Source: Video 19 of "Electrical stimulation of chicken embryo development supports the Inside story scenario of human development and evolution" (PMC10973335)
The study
The author films live chicken embryos, mostly at about day 3 of incubation (stages HH18-20), applies brief electrical pulses to the head, and asks how the size of the brain vesicles and the flexure of the head are mechanically related.

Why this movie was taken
It shows an embryo after preparation with no electrical stimulation. Preparation involves cutting the embryo and yolk sac free, tearing away the amniotic sac to expose the head, turning the embryo over and folding the yolk sac; embryos are then left to recover on a heated microscope stage in buffer. Single greyscale transmitted or scattered light view of a living, unstained head, with no fluorescent marker. Magnification 4X, total time 90 min; the file has 33 frames, so about 2.8 min apart if evenly spaced. There is no printed clock, scale bar or label. The exact stage of this embryo is not stated.

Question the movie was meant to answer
After handling and without any electrical pulse, do the shape, size or orientation of the head change over time, and if so how?

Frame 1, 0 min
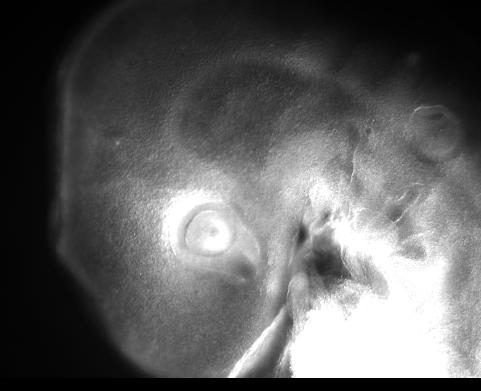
This is the living head of a roughly day-3 chick embryo, seen from the side. Its brain is a closed, fluid-filled neuroepithelial tube, swollen into vesicles and bent ventrally at the cranial flexure. In chick embryos generally, cerebrospinal fluid pressure inflates these vesicles against the tension and stiffness of the neuroepithelium, surface ectoderm and mesenchyme, while the beating heart supplies the tissue. Vesicle volume and head bending could therefore be mechanically coupled.

The head is already well flexed: the broad, smoothly domed outline is probably midbrain continuing round to forebrain, curled toward the chest. The eye has a rounded lens inside the optic cup, and the gap in the cup facing the throat is probably the optic fissure. The rounded otic vesicle marks the hindbrain level, with pharyngeal arches and clefts probably lying between it and the throat. The large shaded oval above the eye may be a brain cavity, but its identity is uncertain without labels. The thin, taut fold between face and chest may be remaining membrane. The probable heart region is saturated, so its beating cannot be judged.

The vesicles look full, with no obvious collapse. This unstimulated embryo will show whether recovery from cutting, amnion removal and turning alone changes head size, shape or flexure.

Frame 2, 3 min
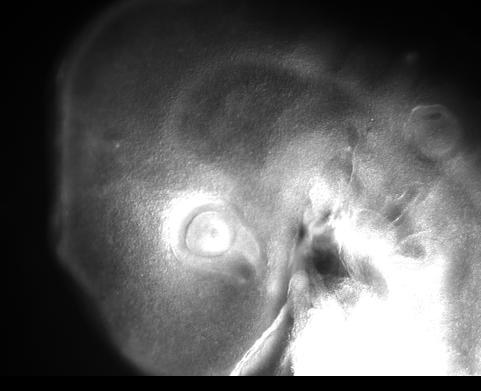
The head keeps its size and flexure over these first few minutes. The outer dome stays where it was, and the eye, the shaded oval above it and the otic vesicle keep nearly the same spacing. The brain vesicles therefore show no sign of leaking or collapsing after handling, and any slow response of the neuroepithelium is still too small to see.

The small change lies at the throat. The fold between face and chest now looks slightly bowed, with a doubled edge, and the tissue at its upper end and the nearby pharyngeal region have shifted subtly. This soft tissue may be settling after the amnion was torn, or being nudged by the heart beside it; frames minutes apart cannot separate a heartbeat from lasting movement. The lens rim and pharyngeal clefts also look different in sharpness, more likely a slight change in depth or tilt than remodelling.

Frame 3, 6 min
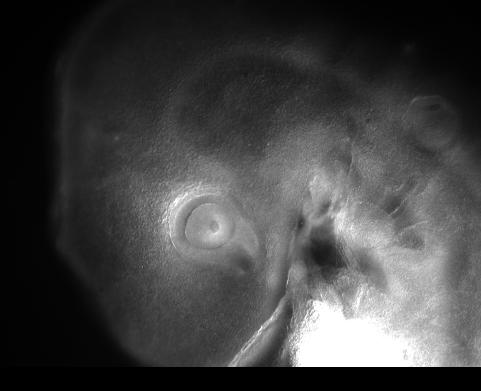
The head still holds its size and flexure, so its brain vesicles are probably keeping their fluid and staying inflated after handling. The eye, the shaded oval and the otic vesicle have all shifted together by about the same amount, along with the image edge. That is a displacement of the view, not the head lifting or bending, and the outer dome shows no clear shrinkage or swelling relative to them.

The fold between face and chest keeps its bend and doubled edge, while the rounded tissue at its upper end looks slightly less prominent. This may be soft tissue still settling or heart-driven motion, with no sign that it is pulling on the head.

The view is darker overall, which brings out a small ringed spot within the lens and more of the throat and pharyngeal tissue. The spot was faintly present before, so it is not newly formed; it may be a trace of lens-vesicle closure, or simply refraction.

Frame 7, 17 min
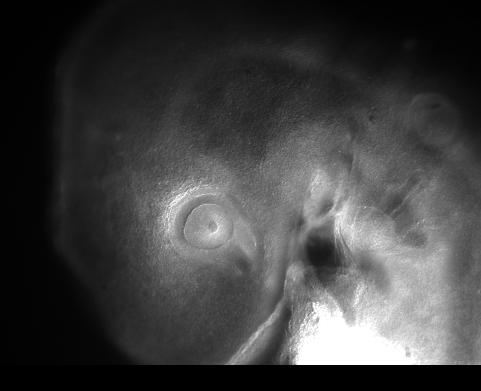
The head is starting, barely, to swing backward, lifting the face away from the chest. Since 6 minutes the optic fissure has turned by a little over one degree about the lens in the direction that opens the flexure, while the otic vesicle region has turned about as much the other way. Drift of the view would carry both together, and a change of focus would turn neither. The angle is still close to the limit of what can be told from tilt. The brain vesicles stay inflated, with no dent or sudden collapse.

The pharyngeal tissue also changes modestly. The ridge above the dark throat recess, and the fine lines along the recess wall facing the pharyngeal arches, become progressively clearer. Soft tissue here may be relaxing or creasing after handling, though a slow change of depth or tilt could also expose these surfaces: the lens rim sharpens while the otic wall and clefts soften.

The fold's doubled edge has largely merged into one. The rounded tissue at its upper end is distinct again, so its earlier fading was not lasting settling.

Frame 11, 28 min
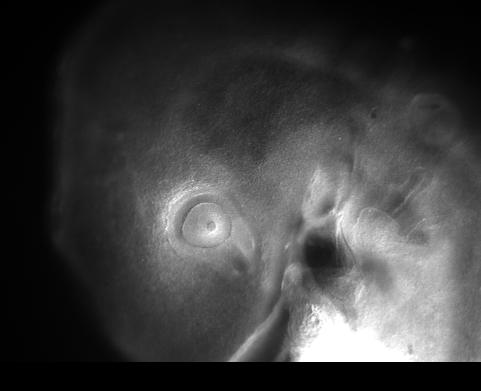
The head is turning backward, a retrograde rotation that partly opens its flexure. The optic cup and its fissure have now turned about 3 degrees since 6 minutes, and the forebrain side of the head has moved the same way, away from the chest. The hindbrain around the otic vesicle has turned more than 2 degrees in the opposite sense, so the bend between head and neck is changing and the embryo is not simply rolling over whole. The turn is centred close to the eye, which is why the line from lens to otic vesicle keeps its direction.

The surface of the head also draws toward the eye by roughly 2%, while the lens keeps its diameter. That may be slight contraction of the vesicle wall and overlying tissue, but some roll out of the plane could look similar.

A probable pharyngeal arch moves away from the eye by about a seventh of a lens diameter as the throat recess opens, as expected if the face is lifting. Its rounded margin also gains a crisp outline, more likely through a change in depth than through arch growth.

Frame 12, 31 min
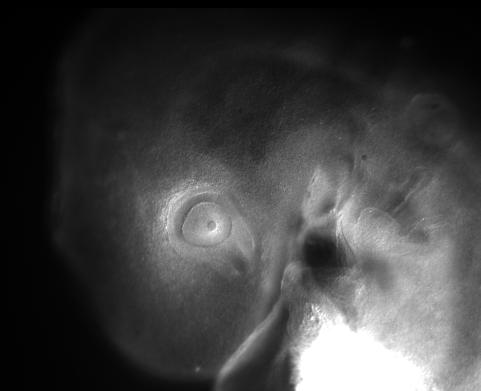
The backward turn continues without a break, with the eye rotating by a further fraction of a degree since 28 minutes. The lens keeps its diameter, and the brain vesicles show no collapse.

The field of view has moved relative to the embryo, revealing more of the front of the head. The probable forebrain continues as a smooth, rounded contour with no visible dent or tear, extending the evidence for an inflated brain to a region that was cut off before. The fold toward the chest now turns sharply just beyond this contour and continues past the head. That fits a remnant of amnion or folded yolk sac better than part of the face, though its attachments are unseen.

The pharyngeal arch margin stays in place over this short step, while the fine lines beside the throat recess and the otic wall look fainter. Small changes in depth or lighting explain this better than tissue remodelling.

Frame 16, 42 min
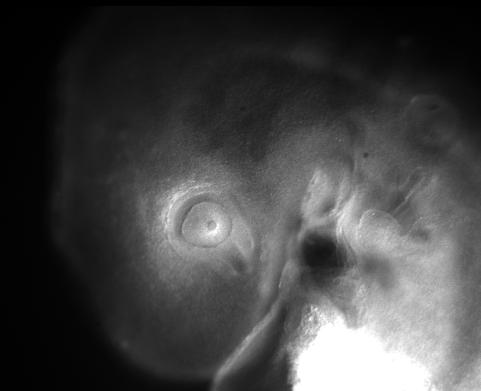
The head keeps rotating backward at an almost steady rate. The optic cup and fissure turn a further 1 to 1.5 degrees between 31 and 42 minutes, making over 4 degrees since the start, and the forebrain contour slides the same way while the hindbrain and trunk turn slightly against it. Nothing jerks or reverses, so a slow mechanical relaxation or a sustained contraction after handling is more likely than a twitch or heartbeat. The surface of the head lies about 4% closer to the eye than at the start, but the outer contour has drawn in much less, so any loss of vesicle volume is small and uncertain.

The membrane-like fold shifts slightly toward the face, in step with the forebrain beside it. It may be riding on the head, or taking up space as the face lifts. The rounded tissue at its upper end becomes narrower and less distinct, as it did before, so this may be reversible. The optic fissure looks somewhat clearer, probably from a small depth change in addition to its rotation.

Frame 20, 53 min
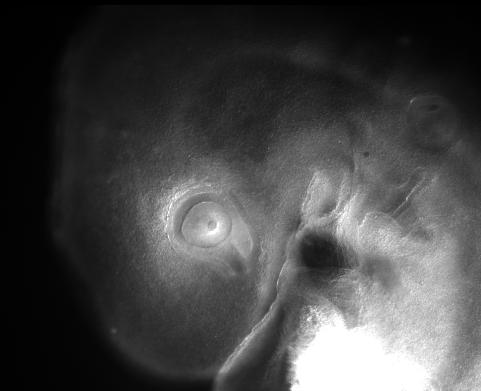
The head is still swinging backward: the eye turns another 1.5 degrees by 53 minutes, close to 6 degrees in all, and the forebrain and fold keep moving away from the chest together. The hindbrain's opposite turn is slowing, at about 4 degrees, so the recent change lies mainly in the head itself. The lens keeps its diameter and the forebrain contour stays smooth, so the brain has not collapsed even as the flexure opens.

A speck slides along the forebrain edge faster than the head turns until about 50 minutes, so it is probably a loose particle and a poor marker of the rotation.

The near tissue surfaces have probably changed depth, mostly from 48 minutes on. The membrane-like fold gains a crisp edge, the otic wall and cleft lines sharpen, and the arch loses its smooth outline to a granular texture. The embryo may have sunk or tilted slightly, or the focus drifted. A small roll of the head could therefore accompany the turn seen from the side.

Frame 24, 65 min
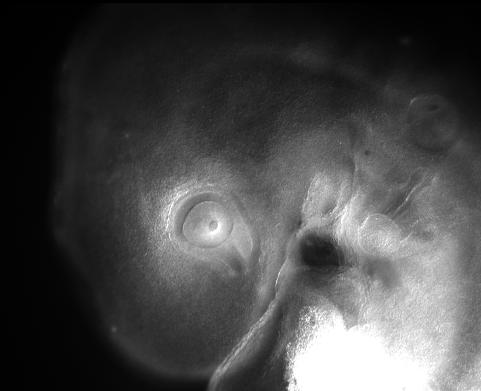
The retrograde rotation goes on but a little more slowly. The eye has turned about 7 degrees by 65 minutes, and the forebrain contour has shifted toward the back of the head by the same movement. Lens and otic vesicle keep almost the same spacing because the head pivots near the eye; that distance cannot detect this turn. The surface of the head lies 5 to 6% closer to the eye than at the start, while the lens keeps its diameter. A true contraction of the head tissue would fit, but the outer contour has shrunk far less, so a slight roll remains possible.

The probable arch recovers its smooth, rounded outline where it had looked granular, so the earlier loss of outline was reversible and not lasting remodelling. The dark throat recess gains a sharper lower border, while the shaded oval above the eye loses contrast; small changes in depth can explain both.

The membrane-like fold moves with the forebrain, keeping about the same gap to it, and its edge at the free-running end looks broader and doubled. It probably stays in contact with the head, or is pushed along by it.

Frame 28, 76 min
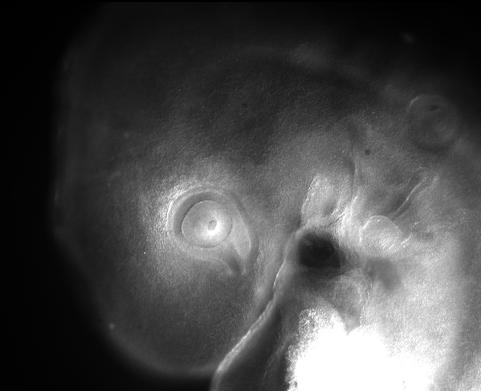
The head continues its backward turn, reaching about 8.5 degrees at the eye by 76 minutes. The hindbrain and trunk have almost stopped turning, so nearly all the remaining motion is in the head. The lens keeps its diameter and the forebrain contour stays smooth, so the flexure is opening without the vesicles caving in.

The membrane-like fold flickers from one frame to the next. Its free end looks broad and doubled at 65, 70 and 73 minutes, and narrower at 68 and 76. This rapid wobble may be the nearby heart sampled at different phases of its beat, though the beat itself is not resolved. Beneath the wobble the fold keeps drifting toward the face along with the forebrain, so the two seem to move together over tens of minutes.

The margins of the optic cup and fissure become clearer, and the fissure lies further round the lens than before. Because the whole cup turns with the head, this is rotation plus a small depth change, not fissure closure.

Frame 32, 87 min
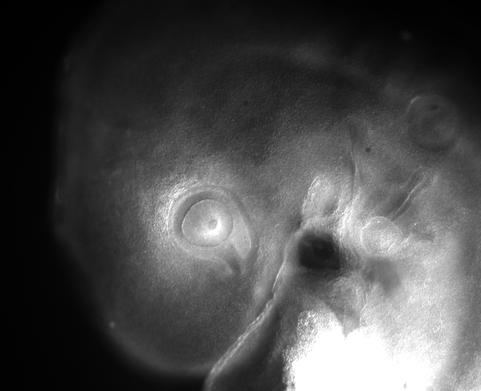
The backward rotation levels off. The eye turns only a few tenths of a degree between 76 and 87 minutes, after roughly a degree every eight minutes for most of the past hour, and the hindbrain and trunk are still. A response that rises steadily and then saturates would suit tissue relaxing to a new balance of tension after handling, or a contraction that has run its course; the movie reports no force and cannot separate them. The face ends lifted further from the chest, and the fissure stays in its turned position, so this is a lasting change of posture and not a wobble.

The membrane-like fold, broad and doubled from 79 through 87 minutes, hardly advances now that the forebrain has almost stopped. That agreement in timing supports the idea that the two move together. The lens rim and arch outline sharpen in place, probably through a small depth change and not growth.

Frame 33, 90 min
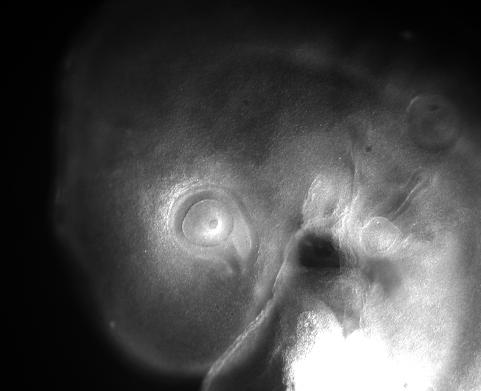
The head rests in its new, less flexed position, with no further turn of the eye that can be measured in this last interval. The membrane-like fold stays broad and doubled beside the forebrain. The throat recess regains a sharper lower border and fine lines along its wall while the optic fissure softens. Both have come and gone before, so a small depth change is likelier than remodelling.

Over 90 minutes and without any electrical pulse, this embryo's eye turned backward by nearly 9 degrees and the rest of the visible head by about 4 to 6, while the hindbrain turned about 5 degrees the other way. The surface of the head drew in by about 4 to 7%, but its outline by only 1 or 2% and the lens not at all. Growth is an unlikely cause: normal development at this age deepens the flexure. Handling, loss of the amnion, tissue contraction or a change in blood supply could each contribute. The heartbeat is unreadable here, and head width is unseen.

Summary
The day-3 chick brain is a closed neuroepithelial tube. In chick embryos generally, cerebrospinal fluid pressure inflates its vesicles against tension in the neuroepithelium and overlying tissue. In this unstimulated embryo the head slowly rotated backward, lifting the face from the chest and partly opening its flexure. The optic cup and fissure turned nearly 9 degrees about the lens, beginning by about 10 to 17 min, running steadily to about 76 min and then levelling off. The rest of the visible head turned about 4 to 6 degrees the same way, while the hindbrain around the otic vesicle turned about 5 degrees the other way. The lens kept its diameter, and the forebrain contour, fully visible from 31 min, showed no dent or collapse.

The surface of the head drew toward the eye by about 4 to 7%, though the outline shrank by only 1 or 2%. The throat recess opened as the pharyngeal arch moved away from the eye, and the membrane-like fold moved with the forebrain by about a fifth of a lens diameter. The arch outline sharpened, became granular and recovered, which favours depth changes over growth.

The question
Yes: after handling and without any pulse, the orientation of the head changed, as a retrograde rotation. Frames at 6, 31, 53, 76 and 90 min show it best, in the bearing of the optic fissure from the lens and in the forebrain contour. The distance from lens to otic vesicle and its direction hardly change, because the pivot lies near the eye. In the study's other movies, measured the same way, a head turning backward after a strong pulse also draws in, and a head flexing forward as the heart quickens expands. This embryo resembles the first.

A reduction in size is less certain, because a small roll out of the plane could make the surface appear to shrink. The author attributes the movement to mechanical stimulation during handling. The movie cannot test that, as nothing is recorded before handling and there is no unhandled embryo. It does show that an embryo can rotate this way without a pulse, so the effect of a pulse must be judged against such spontaneous movement.

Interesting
The turn is slow, smooth and saturating. Contraction of the neuroepithelium or surface tissue, elastic recoil after the amnion was torn, or weaker blood flow could each produce it; I favour a mechanical response to handling, with moderate confidence. Filming embryos with and without a contractility inhibitor, while recording the heartbeat, would separate these.

The head and hindbrain turned in opposite senses, so the bend between them opened. The whole embryo did not simply roll within the plane. Whether the bend opened at one hinge or along the whole neck is unclear; tracking marks placed along the dorsal midline would tell.

The fold and forebrain moved together and slowed together. The fold may be carried by the head or may pull on it, and the movie cannot say which (low confidence). Cutting the fold during the rotation would test this.

The gap in the optic cup stays visible as it turns; it is probably the optic fissure, still open (moderate confidence). In chick the fissure margins do not begin to fuse until about stage HH27 [PMC6606025], later than this embryo's likely age.

